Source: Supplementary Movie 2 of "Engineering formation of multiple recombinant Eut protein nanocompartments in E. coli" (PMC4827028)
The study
The authors express shell proteins of the Salmonella enterica ethanolamine utilization (Eut) bacterial microcompartment in E. coli, and test whether other genes of the eut cluster affect the compartments that form.

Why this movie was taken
It shows live E. coli C2566 expressing the five shell proteins EutS, M, N, L and K with no additional eut gene, for comparison with cells that also carry one. The cells also express EutC1-19-EGFP (green), a fluorescent cargo protein with a short tag that targets it to the inside of the compartments; discrete bright spots are used as the sign of compartments. Single panel, widefield fluorescence, 100x objective, cells immobilised under mounting oil. The time-lapse images were deconvolved to remove out-of-field fluorescence. 92 frames; frame interval and scale are not given. Green arrows are drawn on the frames; the paper does not explain them.

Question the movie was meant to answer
How is the green cargo signal distributed in each cell, and how does it behave over time?

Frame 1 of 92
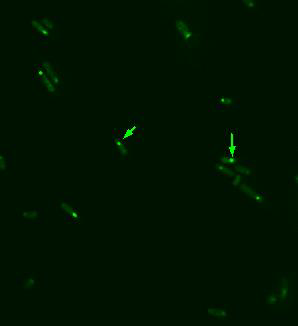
These E. coli are sorting a fluorescent cargo between their cytoplasm and what are probably protein compartments. In Salmonella, Eut shell proteins tile into a polyhedral shell around ethanolamine-degrading enzymes and probably limit the escape of toxic acetaldehyde; EutN likely caps the vertices (PMC12487888). Here the cells make only the five shell proteins plus EGFP carrying the first 19 residues of EutC. In other E. coli work EutS alone was necessary and sufficient to gather this cargo into foci (PMC3299773). In Salmonella, however, EutQ bridges the EutC tag to the shell (PMC12487888), and no eutQ is added here, so how the tag docks is open. The movie asks where the cargo gathers and whether it stays put.

At the start, most cells already hold cargo in two pools: a weak haze, probably unencapsulated EutC1-19-EGFP, and usually one compact focus toward one end. The left arrowed focus lies close to a pole, while the right one sits off-centre, roughly a third of the cell length from the nearer end. Neighbours differ, some showing only a faint focus or none, probably from uneven expression or assembly. An off-centre or polar position fits a large body excluded by the nucleoid, but cargo that clusters without a shell settles at poles too, so position alone cannot prove a shell. Nor can a focus this small distinguish one compartment from a tight cluster.

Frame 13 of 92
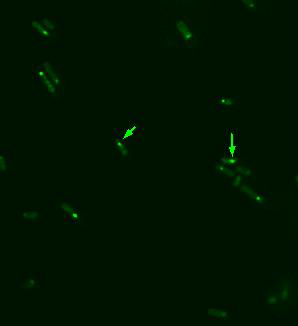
The cells are keeping their cargo where it was: each clear focus, including the two arrowed ones, stays at the same place in its cell, and none visibly splits, merges or crosses the cell. The small displacement shared by all cells is drift of the field; beyond it, foci move by no more than a few hundredths of a cell length.

This persistence suggests that the focal EutC1-19-EGFP is held in something large or anchored. Free GFP diffuses at several square micrometres per second in E. coli (PMC3182251), so an unbound concentration should even out within about a second, although the unknown frame interval prevents a rate estimate here. In earlier work native Eut compartments moved about in Salmonella, while recombinant ones looked stationary in E. coli (PMC3299773), as here. Crowded cytoplasm and the nucleoid probably confine the body. A shell would explain this, and a hydrophobic stain did not mark such foci as inclusion bodies in that earlier work, but clustered cargo would also stay put. The cytoplasmic haze remains, so loading is incomplete, and a steady focus could still exchange molecules with it. Brightness changes are small, with no clear sign of new assembly or release.

Very faint blurs also cross between the attached cells, probably unattached cells far out of focus.

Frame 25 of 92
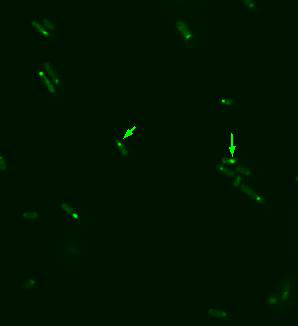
The cells hold the same division of cargo as before. Each clear focus, including both arrowed ones, keeps its place at the cell end, and the cytoplasmic haze neither drains into the foci nor visibly gains from them. So EutC1-19-EGFP is either at a balance between the two pools or exchanging too slowly to see. The leftover haze could mean that cargo outnumbers the docking sites, or that closed shells no longer admit it; the movie cannot separate these.

Cells with only a weak focus or none have not built a clear one, so the differences between neighbours are stable over this span. No cell visibly lengthens or divides either, so the span is probably short relative to a generation, or growth has stalled under the oil. Foci have therefore not been tested by nucleoid segregation or division. Fine grain along one paired cell comes and goes with image noise, so it is not evidence of extra small compartments.

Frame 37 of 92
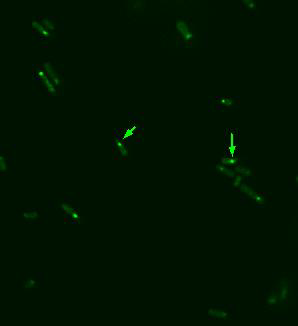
The cells did not visibly change how they partition the cargo: the foci, including both arrowed ones, keep their places, and no cell gains, loses or divides one. Dimming of the focus in the broad cell near the top is within the flicker seen between neighbouring frames, so it is not evidence of cargo release.

Two unarrowed pairs give a useful contrast. In one, a longer cell keeps a strong focus near its end while its short, dim neighbour keeps EutC1-19-EGFP nearly even along its length. In the other, both side-by-side cells hold a focus, a bright one and a weak one at opposite ends. The tagged cargo therefore does not condense in every cell that makes it, at least over this span. Perhaps the diffuse cell lacks enough shell protein to nucleate a compartment, or has too little cargo to cluster; shell levels are not visible here. The steadiness of both states suggests that foci formed before imaging and that any new nucleation is rare or slow.

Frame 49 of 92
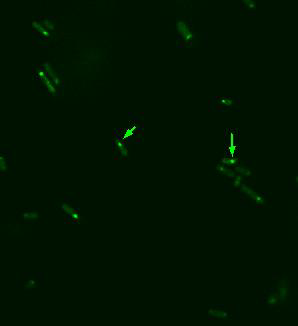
The adhered cells did not visibly change how they hold their cargo. Both arrowed foci and those in neighbouring cells keep their places, and the pair with one focal and one diffuse cell still contrasts. Slightly weaker foci in some cells are small changes without matching haze, so they are not evidence of cargo escaping.

The main event is in the fluid. Several blurred patches, probably unattached cells out of focus, cross between the adhered cells, clearer than the very faint ones before. They all travel the same way, by about one to two cell lengths per frame, and successive patches repeat the route. C2566 derives from E. coli B, whose strains are deficient in flagella (PMC7907004), so swimming is unlikely, and a shared direction points to flow in the fluid more than to Brownian motion. Whole cells are thus swept along while foci in attached cells barely move. The interval is therefore long enough for substantial motion in the fluid, which strengthens the case that the focal bodies are confined. It says nothing about molecular exchange, and still cannot separate a shell from clustered cargo.

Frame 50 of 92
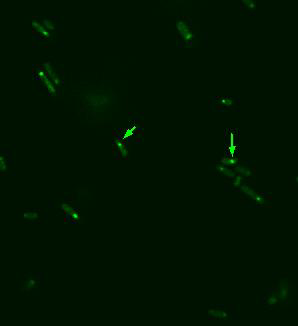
The attached cells did not visibly change how they hold EutC1-19-EGFP over this single interval: both arrowed foci and the other clear ones keep their places.

The brighter cell of the side-by-side pair above the left arrowed cell looked beaded one frame ago and is now smooth, while its focus persists. Beading that vanishes so fast is best read as noise, not as small compartments dissolving. Its dimmer neighbour keeps a weak focus at the opposite end in both frames.

A blurred patch now lies about two cell lengths from where one was in the previous frame, displaced the same way as the earlier patches. It is probably one unattached cell carried by the same flow, although its identity cannot be confirmed. That attached cells keep their foci still while fluid moves past them again suggests that the focal bodies are confined.

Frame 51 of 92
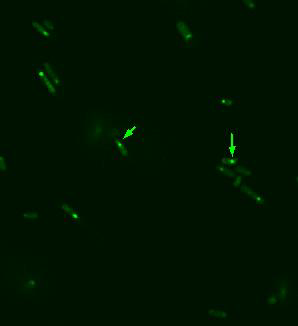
The attached cells did not visibly change how they partition EutC1-19-EGFP; both arrowed foci and the other clear ones stay in place within their cells.

The unattached cell probably kept drifting. Its out-of-focus patch is now about one and a half cell lengths further on, close to the left arrowed cell, and has become narrower and turned relative to its previous long axis. A similar patch in three successive frames, always displaced the same general way, makes one cell tumbling in a flow the simplest reading, though not certain. A second, much fainter patch lies on the other side of the left arrowed cell, so more than one cell is passing. The arrowed cell and its focus do not shift as they go by.

The left arrowed focus lies slightly inside the cell end, with cytoplasmic haze on both sides. Like the right one, this body is not pressed into the tip, so its steadiness probably reflects crowding or a nearby nucleoid rather than attachment to the polar cap, and still fits either a compartment or clustered cargo.

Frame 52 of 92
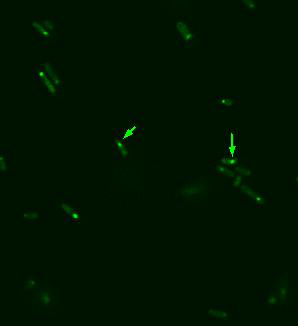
The attached cells still hold EutC1-19-EGFP in the same foci and cytoplasmic haze. Both arrowed foci stay put, including the left one now that the blurred cell beside it has gone, so the focus did not depend on that neighbour's out-of-focus light.

The unattached cells kept moving with the flow. The patch that lay beside the left arrowed cell is probably the broad, very faint one now just past it, about two to three cell lengths further on and deeper out of focus. The clearer body now between the two arrowed cells is more likely the faint patch from the other side of the left arrowed cell, carried about three cell lengths and nearer the focal plane. No single cell need have made a long jump; several cells are passing at different depths, entering and leaving focus.

Another body has appeared beside a small attached cell near the lower left. That attached cell had a halo one frame ago and is now dimmer, probably because a floating cell lay over it and moved aside, not because it released cargo. Brief brightening of an attached cell can therefore come from a passing neighbour, not from new cargo loading.

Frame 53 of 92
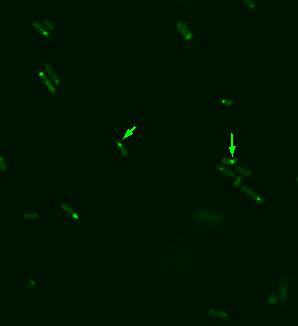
The attached cells keep EutC1-19-EGFP partitioned as before: both arrowed foci and the other clear ones hold their positions, and the cytoplasmic haze persists around them. Small brightness differences are within flicker, so nothing here indicates loading or release.

The unattached cells are again what moved. The blurred body between the arrowed cells has gone, and a fainter, broader one now lies about two cell lengths away, tilted differently. If it is the same cell, it probably drifted, turned and moved further from the focal plane, so its dimming is not cargo loss. Such cells are too blurred to score for foci, so the evidence on cargo comes only from attached cells.

Near the lower left, the floating body has also left, yet the small attached cell beside it keeps its weak spot. That spot is therefore probably the cell's own cargo, not its neighbour's stray light, but whether it is a compartment or an aggregate remains open.

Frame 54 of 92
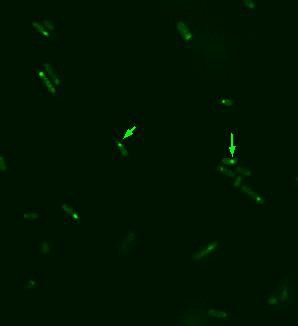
A drifting cell has now come close enough to the focal plane to show how it holds its cargo: EutC1-19-EGFP forms a compact focus just inside one end, with dimmer haze along the rest of the rod. A tilted cell would look brighter at its nearer end, but a spot this discrete, with haze on both sides, is more likely a true focus. This corrects my earlier remark that floating cells cannot be scored. It also suggests that adhesion is not needed for the focal state, and supports reading the earlier blurred patches as cells.

It lies about one and a half cell lengths from the last patch and may be the same cell, turned. Fainter patches elsewhere show that several cells are drifting.

The attached cells, including both arrowed ones, keep their foci. Beading has returned in the brighter cell of the pair, again consistent with noise rather than compartments assembling and dissolving.

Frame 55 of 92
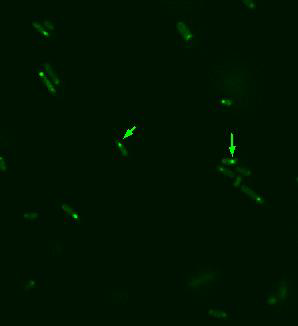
The drifting cell that showed a clear focus has probably sunk or risen out of the focal plane. A broad, much dimmer rod at nearly the same tilt now lies a little over one cell length away, and no focus can be picked out in it. If this is the same cell, its compact body of EutC1-19-EGFP has not dispersed: the whole rod blurred and faded together, as defocus predicts, whereas release would leave a sharp cell with brighter haze. A missing focus in a drifting cell is therefore no evidence of a diffuse state.

Most other faint patches have matches displaced the same way, as over the earlier frames, while one has hardly moved and one has left. Flow in the fluid therefore explains the drift best, slower for some cells, perhaps those closer to the glass; Brownian motion probably adds the turning.

The attached cells did not visibly change their partitioning: both arrowed foci hold their places. The beading in the paired cell has softened again, within flicker.

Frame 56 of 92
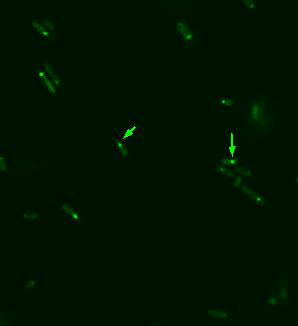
A drifting cell has come nearer the focal plane beside the small attached cell above the right arrowed one, and its EutC1-19-EGFP looks spread along the rod, without the compact focus seen in the floating cell two frames ago. It may be the very faint patch that lay about two cell lengths away, now risen or sunk toward focus, so its brightening is not new cargo loading. The diffuse look is only weak evidence of a focus-free cell: a broad halo, stretched to one side, shows that it is still partly defocused, perhaps because the cell is tilted or another cell lies beyond it, and a small body out of plane would be lost in that light.

The blurred rod discussed in the last note has disappeared, so whether its focus survived cannot be checked.

The attached cells did not visibly repartition their cargo; both arrowed foci hold their places, and small brightness differences are within flicker.

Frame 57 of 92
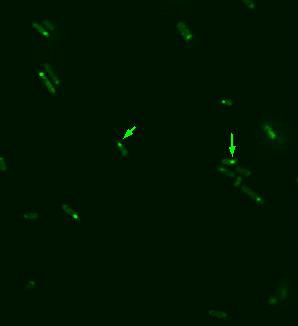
The drifting cell has probably turned and come closer to the focal plane, and its EutC1-19-EGFP now looks less even than in the last note. The rod lies about one and a half cell lengths from its previous place, rotated by roughly a third of a right angle, with a crisper outline and less halo. Its cargo signal rises toward one end, yet forms no spot as compact as those in attached cells. A gently tilted cell would look like this, as would a slightly defocused polar body, so the earlier diffuse appearance should not be taken as its true state. The brightening fits refocusing rather than cargo loading.

A faint patch still lies just beyond the brighter end, having apparently moved with the cell. It may be a second cell stuck to it or a sister not yet separated, but it is too blurred to tell.

The attached cells did not visibly repartition their cargo, and both arrowed foci stay put.

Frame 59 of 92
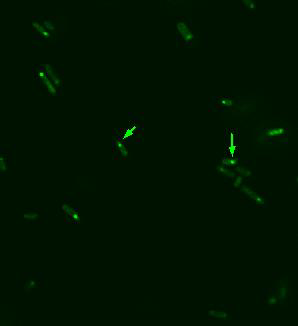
The drifting cell has probably levelled into the focal plane, and its EutC1-19-EGFP now fills the whole rod without one dominant focus. After barely moving at first, it swung by roughly two thirds of a right angle or more and its halo shrank. Both ends are bright, with a weaker rise between them. The earlier one-sided gradient was therefore probably mostly tilt or defocus, and the spread-out reading from frame 56 regains support. Cargo may be mostly cytoplasmic here, or divided among several small bodies; a single sharp view cannot tell uneven cargo from the grain seen in the paired cell.

The faint patch beyond one end first grew clearer, and now only a dim haze lies near the other end. It could be a companion carried round by a larger turn or an independent drifter, so my suggestion of a stuck sister remains unproven.

Attached cells keep their foci, including both arrowed ones; dimming in the broad cell is within flicker.

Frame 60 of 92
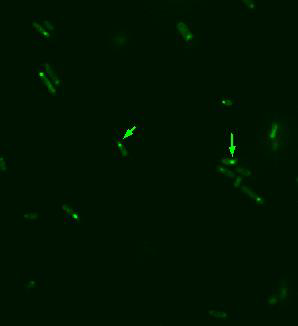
The drifting cell has pivoted almost in place, and its faint companion appears to have turned with it. The rod swung by roughly 60 degrees, taking the shorter route, while its centre hardly moved. The dim haze near one end now lies as a clearer patch just beyond what would be that same end. This makes a linked pair, either stuck cells or unseparated sisters, more likely than an independent drifter, though no junction is visible.

EutC1-19-EGFP still fills the rod without a compact focus, but it is now brighter toward the companion, whereas one frame ago both ends were bright. The weaker rise between the ends has gone too. A shift this quick fits slight tilt, blur and noise better than cargo moving between poles, so it weakens the suggestion of several small bodies and favours mostly cytoplasmic cargo, without excluding a weak polar body.

The attached cells, including both arrowed ones, keep their foci in place.

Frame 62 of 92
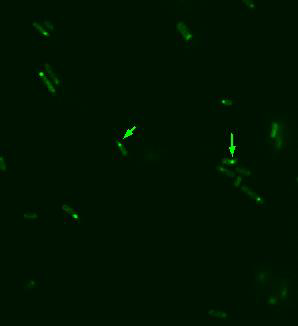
The floating pair has almost stopped turning, and its companion now shows itself as a second cell. The main rod barely moved at first, then became slightly more upright with its centre still nearly in place, while the compact patch beyond its lower end became a longer, dim rod, offset to one side and probably overlapping that end. The companion has probably levelled toward the focal plane. Its continued closeness supports a linked pair. It points away at an angle of roughly 35 to 45 degrees from the main cell's axis, to the same side as in the previous frames, so the two cells probably meet at a bend rather than hinge freely. The slowdown may mean that the main cell has touched the glass, though a lull in drift would look the same.

EutC1-19-EGFP in the main rod is now slightly more even, and its brightening toward the companion has weakened. That supports reading the gradient as partly tilt or blur, with mostly cytoplasmic cargo. The companion is too defocused to score.

The attached cells, including both arrowed ones, keep their foci in place.

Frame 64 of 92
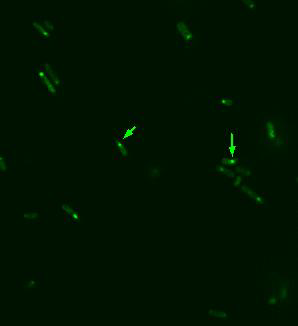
The floating pair's main cell has swung about a point near its lower end, which suggests that it is held there, perhaps by first contact with the glass or by its companion. The upper end swings over by nearly 30 degrees in the first step and comes slightly back in the second, while the lower end stays nearly in place; earlier turns centred on the middle of the rod. The companion remains beside the held end but has faded, so it probably tilted or sank out of focus. It still points off to the same side at a similar angle, having swung round with the main cell, so the joint looks bent and fairly stiff, with at most a little give.

EutC1-19-EGFP again looks brighter toward the lower end, smooth at first and then grainy with two weak beads. This end would brighten if it lay nearest the focal plane, and beads appearing in one step match the noise seen in the paired cell. The reading of mostly cytoplasmic cargo stands, with a weak polar body still possible.

The attached cells, including both arrowed ones, keep their foci in place.

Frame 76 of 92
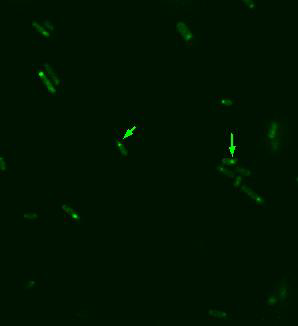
The floating pair's main cell is probably now tethered, because it rocks in place instead of drifting away with the flow. The rocking centres on a point about a third of the way up from its lower end: the free end swings well over, returns partway, swings back, then passes the upright to the other side, an arc of roughly 75 degrees, while the lower end makes smaller opposite shifts. Reversals fit Brownian rocking on a tether better than steady flow, although sparse sampling could hide faster turns. The companion swings with it, always off to the same side at roughly 25 to 45 degrees, which favours a bent, fairly stiff joint over a flexible one.

EutC1-19-EGFP forms no lasting compact focus in the main rod but stays somewhat richer toward the companion through most of the swings. Mostly cytoplasmic cargo fits; a weak polar body or a tilted cell could give the gradient. The cell also dims by about a fifth, probably sinking from focus, so a weak focus could be lost.

Attached cells keep their foci in place, but several peaks fall, the right arrowed one by about 30%. The foci in several cells also broaden, and haze rises slightly in a few. Blurring of the image explains this best; bleaching may add, and slight redistribution cannot be excluded.

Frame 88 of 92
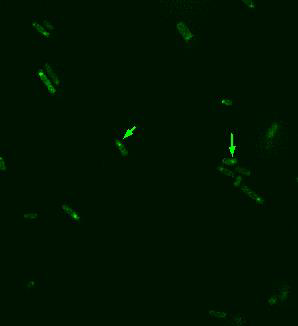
The floating pair behaves like one bent, jointed rod. The main cell leans over, returns, leans further over, swings back past upright within two steps, lingers near upright, then leans over again, an arc of roughly 50 degrees. The swing still centres about a third of the way up from its lower end, so the tether probably lies on the main cell, short of the junction. The dim companion turns with it, staying off to the same side at about 35 degrees. The contact is therefore probably stiff, as between unseparated sisters or cells stuck at an angle. Reversals still fit Brownian rocking. The main cell's EutC1-19-EGFP forms no lasting focus, and its end-to-end gradient has almost gone as it dims further.

Attached cells, including both arrowed ones, keep their foci in place. In the brighter cell of the side-by-side pair the haze has risen slowly, by roughly a sixth over this span, while its focus stays about as strong. New cargo or a shift in focus could do this, and the movie cannot separate them. By the end, grain has sharpened along many cells at once and some foci look weaker. Simultaneous change across unrelated cells fits noise amplified by deconvolution, perhaps as signal bleaches, better than compartments breaking into smaller ones.

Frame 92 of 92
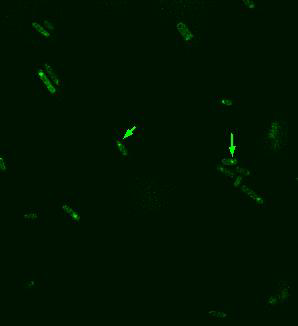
These cells end the movie with EutC1-19-EGFP still split between cytoplasmic haze and mostly one steady focus toward a cell end. Both arrowed foci remain. The right one is compact again after looking smeared, so it had not dispersed, although it is still about a fifth dimmer than it was through the first two thirds of the movie. Grain also sharpens and then softens across neighbouring cells, supporting noise. The broad cell's brighter rim could hint at cargo excluded from the nucleoid, but sharpening by deconvolution is likelier.

The floating pair stays tethered: its main cell swings nearly upright over the first two steps, falls back by almost as much, then partly recovers, with the companion dimly beyond the lower end. No lasting focus forms in the main cell, though it is now dim enough to hide a weak one. A blurred patch passes the left arrowed cell and moves between the arrowed cells, probably another cell carried by the flow.

Overall, the five shell proteins accompany persistent, confined cargo foci in many but not all cells. This fits stable compartments, as does earlier work in which such foci needed EutS and were not stained as inclusion bodies (PMC3299773). Without a shell label or shell-free control in this movie, clustered cargo remains possible.

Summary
These E. coli keep EutC1-19-EGFP in two pools: a weak cytoplasmic haze and, in many cells, one compact focus at a pole or off-centre toward one end. The crowded cytoplasm and nucleoid probably confine so large a body there. Foci are present at frame 1, and the clear ones, including both arrowed ones, hold their places to frame 92 without visibly splitting, merging or crossing the cell. No attached cell visibly grows or divides, so inheritance of the foci is untested.

Unattached cells are swept past in one shared direction, very faintly from the first frames and clearly from about frame 37, so the fluid is flowing. One, with a companion, arrives around frame 56, pivots by frame 60, then rocks in place to frame 92 without forming a lasting focus; it dims by about 40%, so a weak focus could be lost.

Several foci in attached cells lose peak brightness and broaden from about frame 65, before grain sharpens across cells from frame 87. Blurring, bleaching and noise amplified by deconvolution explain this more simply than simultaneous disassembly, but some redistribution cannot be excluded. The brighter cell of one side-by-side pair gains haze by about half over the movie while its focus stays similar, from new cargo or a shift in focus.

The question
The movie answers the question partly. It shows that cargo is shared between diffuse haze and, in many cells, usually one focus toward an end, while other cells show a weak focus or none (frames 1, 50, 55 and 60). Clear foci stay in place at this sampling. By frame 92 both arrowed foci remain distinct, but others, such as that in the upper-left cell, are hard to separate from grain. The movie cannot show whether foci are shells, how many compartments each holds, or whether cargo exchanges with the haze. In earlier work on the same proteins, 84% of C2566 cells had strong foci, usually one or two near the poles and apparently stationary; foci needed EutS and were not stained as inclusion bodies (PMC3299773). That favours shells here. Yet in Salmonella, cargo that cannot link to shell proteins gathers in one polar aggregate, and EutQ makes that link (PMC12487888), so clustered cargo is still possible. In two of the three companion movies, cells hold several foci that shift between frames, so immobile foci are not a limit of the method; the third looks much like this one. The frames do not say which gene each carries.

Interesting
1. Neighbouring cells differ in whether they form a clear focus (frames 1–60). Assembly may need a threshold of shell protein, perhaps EutS, or of cargo. The difference is fairly certain; its cause is a guess. Labelling a shell protein in a second channel and comparing both levels cell by cell would test it, with a shell-free control.

2. Most clear foci sit toward only one end. They may mark the older pole, where large bodies collect in other E. coli work (PMC3636022), yet the left arrowed focus lies slightly inside the tip and the right one about a third of the cell length from it. The asymmetry is clear, but its link to pole age is speculative. Following divisions with a nucleoid stain would test inheritance and exclusion.

3. The late-arriving cell rocks about a point in its lower third, and its companion stays bent about 35 degrees to the same side (frames 60–92). Tethering and a fairly stiff joint are likely; sisterhood is uncertain. A membrane stain would show a septum, and bleaching cargo in one cell would test whether their cytoplasms remain connected.

